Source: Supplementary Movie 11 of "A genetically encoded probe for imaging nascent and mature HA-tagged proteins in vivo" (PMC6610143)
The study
The authors build a genetically encoded antibody fragment (scFv), the HA frankenbody (FB), meant to bind the short HA epitope tag inside living cells, and test it in cultured cells, neurons and zebrafish embryos.

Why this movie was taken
It is the control without target for the zebrafish experiments. mRNA encoding FB-GFP was injected into the yolk of a one-cell embryo, and the mRNA for the HA-tagged, mCherry-labelled histone was left out. A Cy5-labelled Fab against endogenous histone H3K9 acetylation was injected 5-10 min later to mark nuclei. Top left: FB-GFP; top right: the empty red (mCherry) channel; bottom left: anti-H3K9ac Fab; bottom right: merge (FB-GFP green, empty red, Fab blue). Confocal maximum projections of 20 planes at 5 µm steps, at 28 °C, one every 5 min, printed clock 5 to 80 min; imaging began around the four- or eight-cell stage. Stated field of view 423.68 µm; the scale bar length is not stated for the movie.

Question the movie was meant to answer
Where is the FB-GFP signal in the cells of an embryo lacking HA epitopes, compared with the nuclear marker, and does this change over time?

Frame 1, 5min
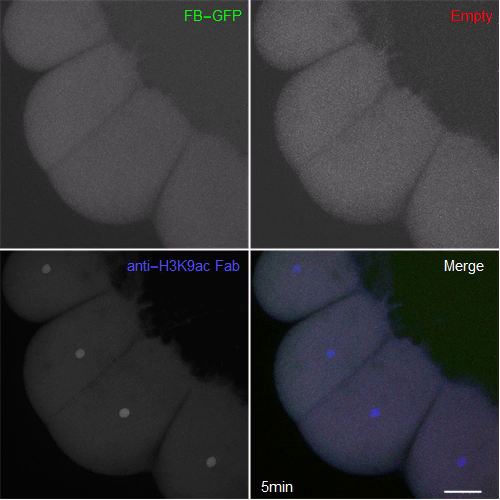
These are early blastomeres of a zebrafish embryo, large cells perched on the yolk. At this stage they divide roughly every 15 minutes at 28 °C without growing, and because the zygotic genome is essentially silent, they run on maternal stores and on whatever mRNA is injected. Here their ribosomes must make FB-GFP from injected mRNA, while the anti-H3K9ac Fab arrives as finished protein and accumulates where it binds acetylated histone. With no HA epitope present, the experiment asks where unbound frankenbody settles, and whether it is drawn to chromatin without a target.

Four blastomeres are in view, each with one compact, Fab-marked nucleus, so all four are probably between divisions and roughly synchronous. Toward the yolk their margin is ragged, with fine cytoplasmic projections, consistent with the incomplete separation from yolk known at these stages. The Fab also leaves a dim cytoplasmic haze, presumably an unbound pool.

The FB-GFP channel is faint, with no visible enrichment or exclusion at the nuclei. The empty channel shows the cells in much the same way, so most of this is probably autofluorescence or detector background. Two neighbouring cells are nevertheless slightly brighter in FB-GFP relative to the empty channel, with a small step at the boundary to the next cell, so a little unevenly shared FB-GFP may already be present. Its localization cannot be judged until its signal rises further above that baseline.

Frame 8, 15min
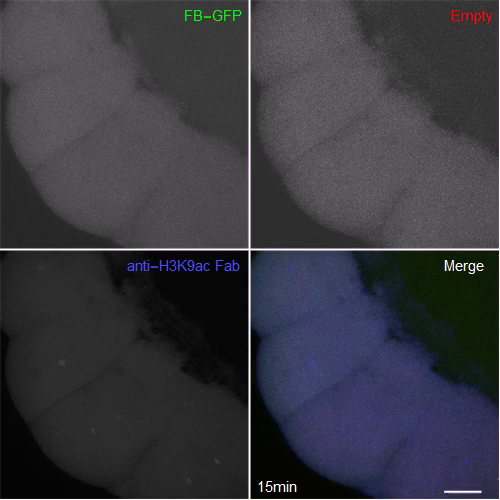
The blastomeres go through mitosis together. By 10 min the broad, smooth Fab-marked nuclei have given way to smaller, dimmer, irregular chromatin, a short bar in one cell, as expected for condensed chromosomes near metaphase. By 15 min two cells each hold two small, separated Fab spots, roughly 50-60 µm apart if each panel spans the stated field. These are probably sister chromosome sets in late anaphase or telophase; no clear furrow has yet formed between them. The other two cells each show a single spot, perhaps because the partner set is hidden or too dim.

The Fab signal probably fades because nuclear envelope breakdown frees unbound Fab into a huge cytoplasm, where the haze brightens slightly; loss of mitotic histone acetylation could add to this. The cells also press closer together, with shallower clefts between them.

FB-GFP is still faint but no longer just the baseline: it creeps up in the cells while the empty channel does not, and two neighbouring cells are now about 10% brighter than the next one, with a step at their shared boundary that the empty channel lacks. A small frankenbody pool is probably being translated, more in some cells than in others. It shows no enrichment on the chromosomes.

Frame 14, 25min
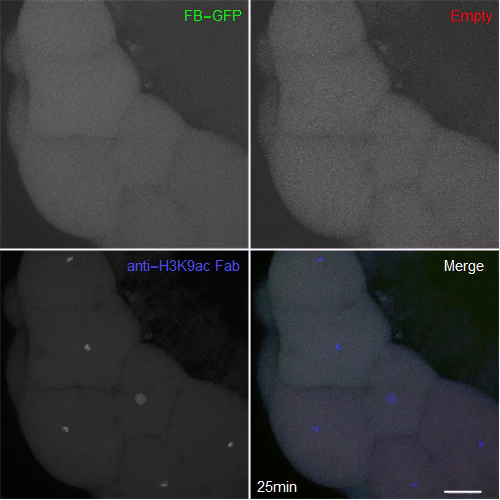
The blastomeres finish one division and most re-enter mitosis. By 20 min new membranes part the daughters and the Fab fills re-formed, larger nuclei, as expected once a nuclear envelope lets it collect on acetylated chromatin. By 25 min five of six visible nuclei have shrunk to compact, irregular bodies, probably condensed chromosomes. That is about 15 min after the last such state, matching a rapid cleavage cycle with almost no gap phases.

One inner blastomere lags. Its nucleus, smaller and dimmer than its neighbours' at 20 min, has grown and is still round at 25 min. It probably descends from the fainter of the paired spots at 15 min, making the compact nucleus across the new boundary its sister. Late nuclear assembly or smaller cell size could delay it; the movie cannot say which.

The yolk-facing margin is smoother and more rounded, suggesting fuller separation from yolk.

FB-GFP keeps rising slowly while the empty channel falls. The brighter cells are now about 14% above their neighbours, with the step on the cell boundary, against about 5% in the empty channel, so newly made frankenbody is probably accumulating unevenly. It remains diffuse, unenriched on round nuclei or condensed chromatin.

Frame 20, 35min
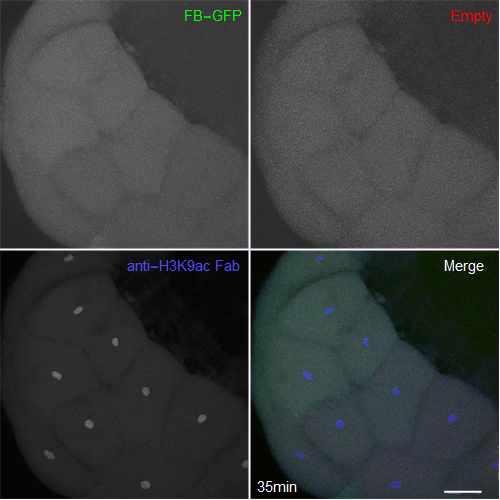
The blastomeres complete another nearly synchronous cleavage. By 30 min most cells hold paired, dim Fab spots, consistent with anaphase, and by 35 min daughters carry compact, brighter nuclei, with new boundaries between some sisters. In two well-resolved pairs the sisters move from about 40 µm apart to roughly 85-115 µm, given the stated field. In zebrafish and frog zygotes, dynein-dependent pulling moves large asters away from the midplane this way (PMC7759381), which would leave each daughter with a roughly central nucleus. Some re-forming nuclei look lobed, perhaps as separately enclosed chromosome groups fuse.

The lagging inner blastomere loses its round nucleus by 30 min, leaving a faint spot, and shows a compact nucleus at 35 min. It probably divided too, but no sister is resolved.

FB-GFP continues its rise and in the brighter group of cells now stands clearly above the empty channel: these cells are nearly 20% brighter than their neighbours, with the change falling at cell boundaries. The daughters of brighter cells are bright too, as expected if they inherit uneven shares of injected mRNA or of the protein made from it. FB-GFP remains diffuse, without enrichment on Fab-marked nuclei.

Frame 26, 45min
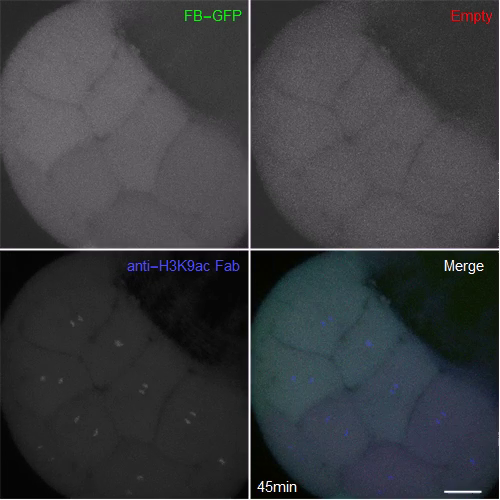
The blastomeres pass through another full cycle, now with a visible stagger. At 40 min the cells along the yolk side have large, round Fab-filled nuclei, probably interphase or early prophase, while three farther from it already hold small, irregular condensed chromatin. By 45 min most cells are in anaphase, and the order persists: sister sets lie roughly 30-40 µm apart in the three early cells but only about 12-16 µm in several late ones, and one cell still shows a single cluster. Anaphase thus recurs about 15 min after the last, and the cells differ by only minutes. Small timing differences probably build up between cells, though a mitotic wave would look similar.

The cells again press together into a smooth outline during mitosis, as at 15 min.

FB-GFP now differs more clearly between cells, with steps at boundaries, supporting translation from unevenly shared mRNA. It marks neither the round nuclei nor the separating chromosomes, as expected without HA.

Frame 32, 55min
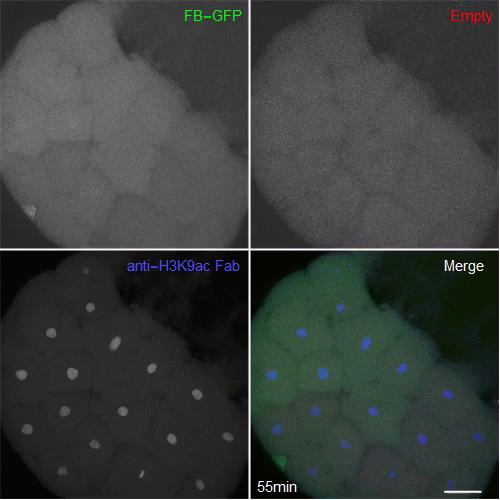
The blastomeres complete another division and most return to interphase. By 50 min separated sister nuclei are filling with Fab, and new boundaries lie between many of them; by 55 min many are larger and smooth, and the embryo's outline is lobed again. The bottommost blastomere runs ahead: its nucleus was already large at 50 min and is now a narrow bar, probably a metaphase plate seen edge-on. Several nearby nuclei have become dimmer and mottled, perhaps starting condensation, so neighbouring cells still differ by minutes.

One yolk-side cell shows only one large, elongated nucleus, perhaps two sisters overlapping in depth. Its single cluster at 45 min may therefore reflect division along the viewing axis rather than a delay.

FB-GFP still steps at cell boundaries, and by 55 min it is also very slightly brighter over the full interphase nuclei, by about 5% of the surrounding signal on average; one nucleus in a high-expressing cell shows this as a faint glow. The empty channel has no such rise. Unbound frankenbody probably diffuses into nuclei, which hold no yolk or organelles to displace it; this is far weaker than the Fab's filling. A much brighter wedge at the embryo's edge, absent from the empty channel and only a speck at 50 min, is probably a high-expressing cell or fragment entering view. The cytoplasmic Fab haze hardly changes, so the balance shifts toward FB-GFP mainly because translation continues.

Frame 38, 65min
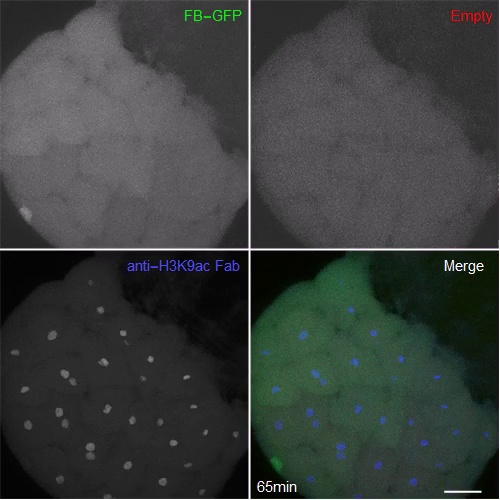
The blastomeres complete another cleavage, roughly doubling the visible nuclei from about 15 to nearly 30. At 60 min most hold dim, irregular chromatin or narrow, plate-like bars, consistent with prometaphase to metaphase, while two cells already show separated sets. Most cells were in anaphase at 45 min, so this cycle probably took slightly over 15 min. By 65 min the Fab again fills compact daughter nuclei. The early bottommost cell's sisters have moved from about 38 to 65 µm apart. Nuclei along part of the yolk side remain small and bar-like while those farther away are larger, so the stagger persists.

Several sister-like pairs nearly touch in projection, probably because they divided partly along the viewing axis, adding depth to the cell mound.

FB-GFP has brightened further in the high-expressing group, still stepping at its border. At 60 min it shows no reliable excess on the condensed chromosomes over the empty channel; by 65 min a very slight one, about 3% of the surrounding signal averaged over the nuclei, returns with the re-forming nuclei. That timing fits unbound protein entering a new nuclear space better than binding to chromatin, though small chromosome bodies are harder to measure. Projection through thick cytoplasm dilutes any nuclear difference.

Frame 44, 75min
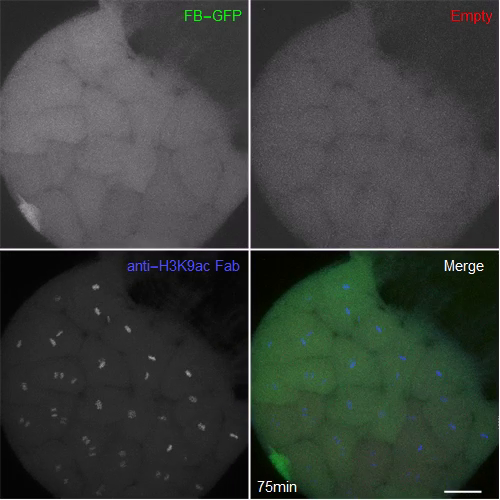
The blastomeres complete an interphase and enter the next mitosis. By 70 min the daughter nuclei are large, smooth and Fab-filled, and by 75 min they have given way to metaphase-like bars or closely paired sets. Most cells were near metaphase at 60 min, so the cycle still takes about 15 min, with no clear slowing.

The stagger carries over: many yolk-side cells, whose nuclei were smallest at 65 min, still hold single bright plates, while many farther away are in early anaphase, with sets roughly 10-20 µm apart. These separating sets are dimmer than the plates, perhaps because each holds half the chromatin, lies deeper, or has lost more Fab since envelope breakdown. The embryo's outline is smooth again.

FB-GFP brightens slightly and keeps its cell-to-cell steps. Over the full nuclei at 70 min it is again about 5% brighter than around them, visible as faint glows in the high-expressing cells, while the empty channel is slightly dimmer there. By 75 min the glows have gone and little excess remains on the condensed chromosomes, as expected if the envelopes break down and unbound protein mixes back into the cytoplasm. The bright edge wedge enlarges to about 40 µm long but shows no Fab-marked nucleus, making a cell fragment somewhat likelier than an ordinary blastomere.

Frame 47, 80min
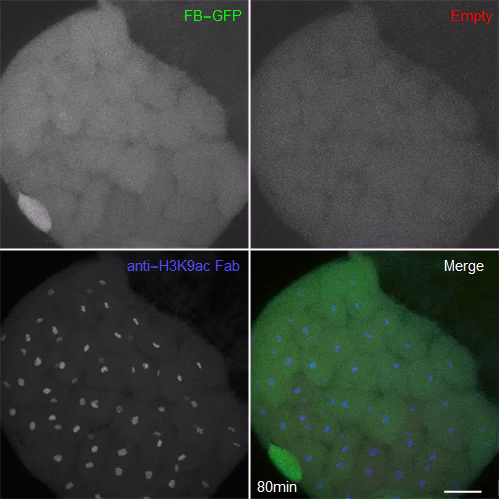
The blastomeres complete another division, roughly doubling the visible nuclei from about 30 to nearly 60. The stagger holds: far from the yolk, daughters already carry rounder, larger, brighter Fab-filled nuclei, whereas yolk-side cells that held single plates at 75 min now show paired narrow bars about 40 µm apart, consistent with late anaphase or telophase. The Fab is probably re-entering nuclei as envelopes re-form. Clefts deepen again as smaller cells separate, and total size hardly changes, as expected of cleavage without growth.

FB-GFP stays spread through the cells with its uneven levels. One brighter patch in a high-expressing cell coincides with a re-formed nucleus, and averaged over some 50 nuclei FB-GFP is about 4% above the surrounding cytoplasm, well beyond the empty channel. Most single nuclei are too close to the noise to see by eye. So unbound frankenbody enters nuclei and is perhaps slightly concentrated there, but across five divisions it never outlines chromatin as the Fab does. That supports its use as an HA-dependent probe with a low nuclear background.

The bright edge body is now a smooth, sharply bounded oval about 75 by 29 µm, as expected of a membrane-enclosed cell or large fragment; it still shows no Fab-marked nucleus.

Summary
The blastomeres cleave rapidly on maternal supplies, splitting a nearly constant cytoplasm into ever smaller cells. Between mitoses, Fab fills the nuclei, where it presumably binds acetylated H3K9. As chromosomes condense, the Fab signal shrinks to small bars or clusters, probably with unbound Fab released at envelope breakdown, then fills the daughter nuclei as they re-form. Five divisions follow the single-nucleus state at 5 min. Anaphase or late anaphase appears at about 15, 30 and 45 min, then most cells are near metaphase at 60 min and in metaphase or early anaphase at 75 min. Cycles therefore last about 15 min without clear slowing. Visible nuclei rise from four to nearly 60; five doublings of four would give 128, so many descendants must lie out of view or too deep. Synchrony loosens by a few minutes from 40 min.

FB-GFP starts close to the empty channel but rises gradually from the first 10-15 min while the empty channel falls, probably by translation of injected mRNA. It is slightly uneven between cells even at 5 min, and the differences between groups of cells persist and widen.

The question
Without HA epitopes, FB-GFP spreads through the cells and never outlines Fab-marked nuclei or condensed chromosomes as the Fab does. It is not perfectly even, though: from about 55 min, interphase and re-forming nuclei average 3-5% more FB-GFP signal than the cytoplasm around them, unlike the empty channel. The excess tends to be larger in high-expressing cells and is smaller or absent on condensed chromosomes at 60 and 75 min. At 20-40 min equally Fab-bright nuclei show none, so Fab bleed-through is unlikely. Unbound frankenbody entering nuclei is the likeliest cause; weak chromatin affinity is not excluded. In the paper's HA-H2B embryo, by contrast, FB-GFP over nuclei late in the movie is roughly twice the surrounding signal, despite dimmer cytoplasm. The movie thus answers mostly: there is no strong nuclear targeting without HA, but a slight nuclear background. The total amount rises; whether the distribution changes is unclear, because early FB-GFP is too dim to reveal a small excess. Maximum projection through thick cytoplasm also dilutes nuclear signal, so the true nuclear concentration is not measured.

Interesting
1. FB-GFP levels step at cell boundaries, faintly at 5 min and clearly by 15-25 min, far more than the empty channel. Uneven mRNA inheritance with little exchange between cells is likely (fairly confident); unequal translation is possible. Co-injecting a fluorescent dextran and detecting the mRNA by in situ hybridisation would separate these.

2. Yolk-side cells divide a few minutes later than cells farther away from 40 min to the end, and one inner cell already lags at 25 min. The stagger is clear; its cause is not. Inherited cell-cycle timing, cell size or a mitotic wave could explain it: division waves run from centre to periphery in early medaka (PMC3131289), and pseudo-waves occur in zebrafish cycles 8 and 9 (PMC13680386). Lineage tracking in 3D with a CDK1 activity sensor, plus local delay of one cell, would test whether timing passes to neighbours or only to daughters.

3. A bright FB-GFP body at the embryo's edge, a speck at 50 min, is a smooth oval about 75 µm long at 80 min without a Fab-marked nucleus. It may be an enucleate, mRNA-rich fragment or a cell whose nucleus lies out of view (low confidence). Membrane and DNA labels with full-depth imaging would decide.

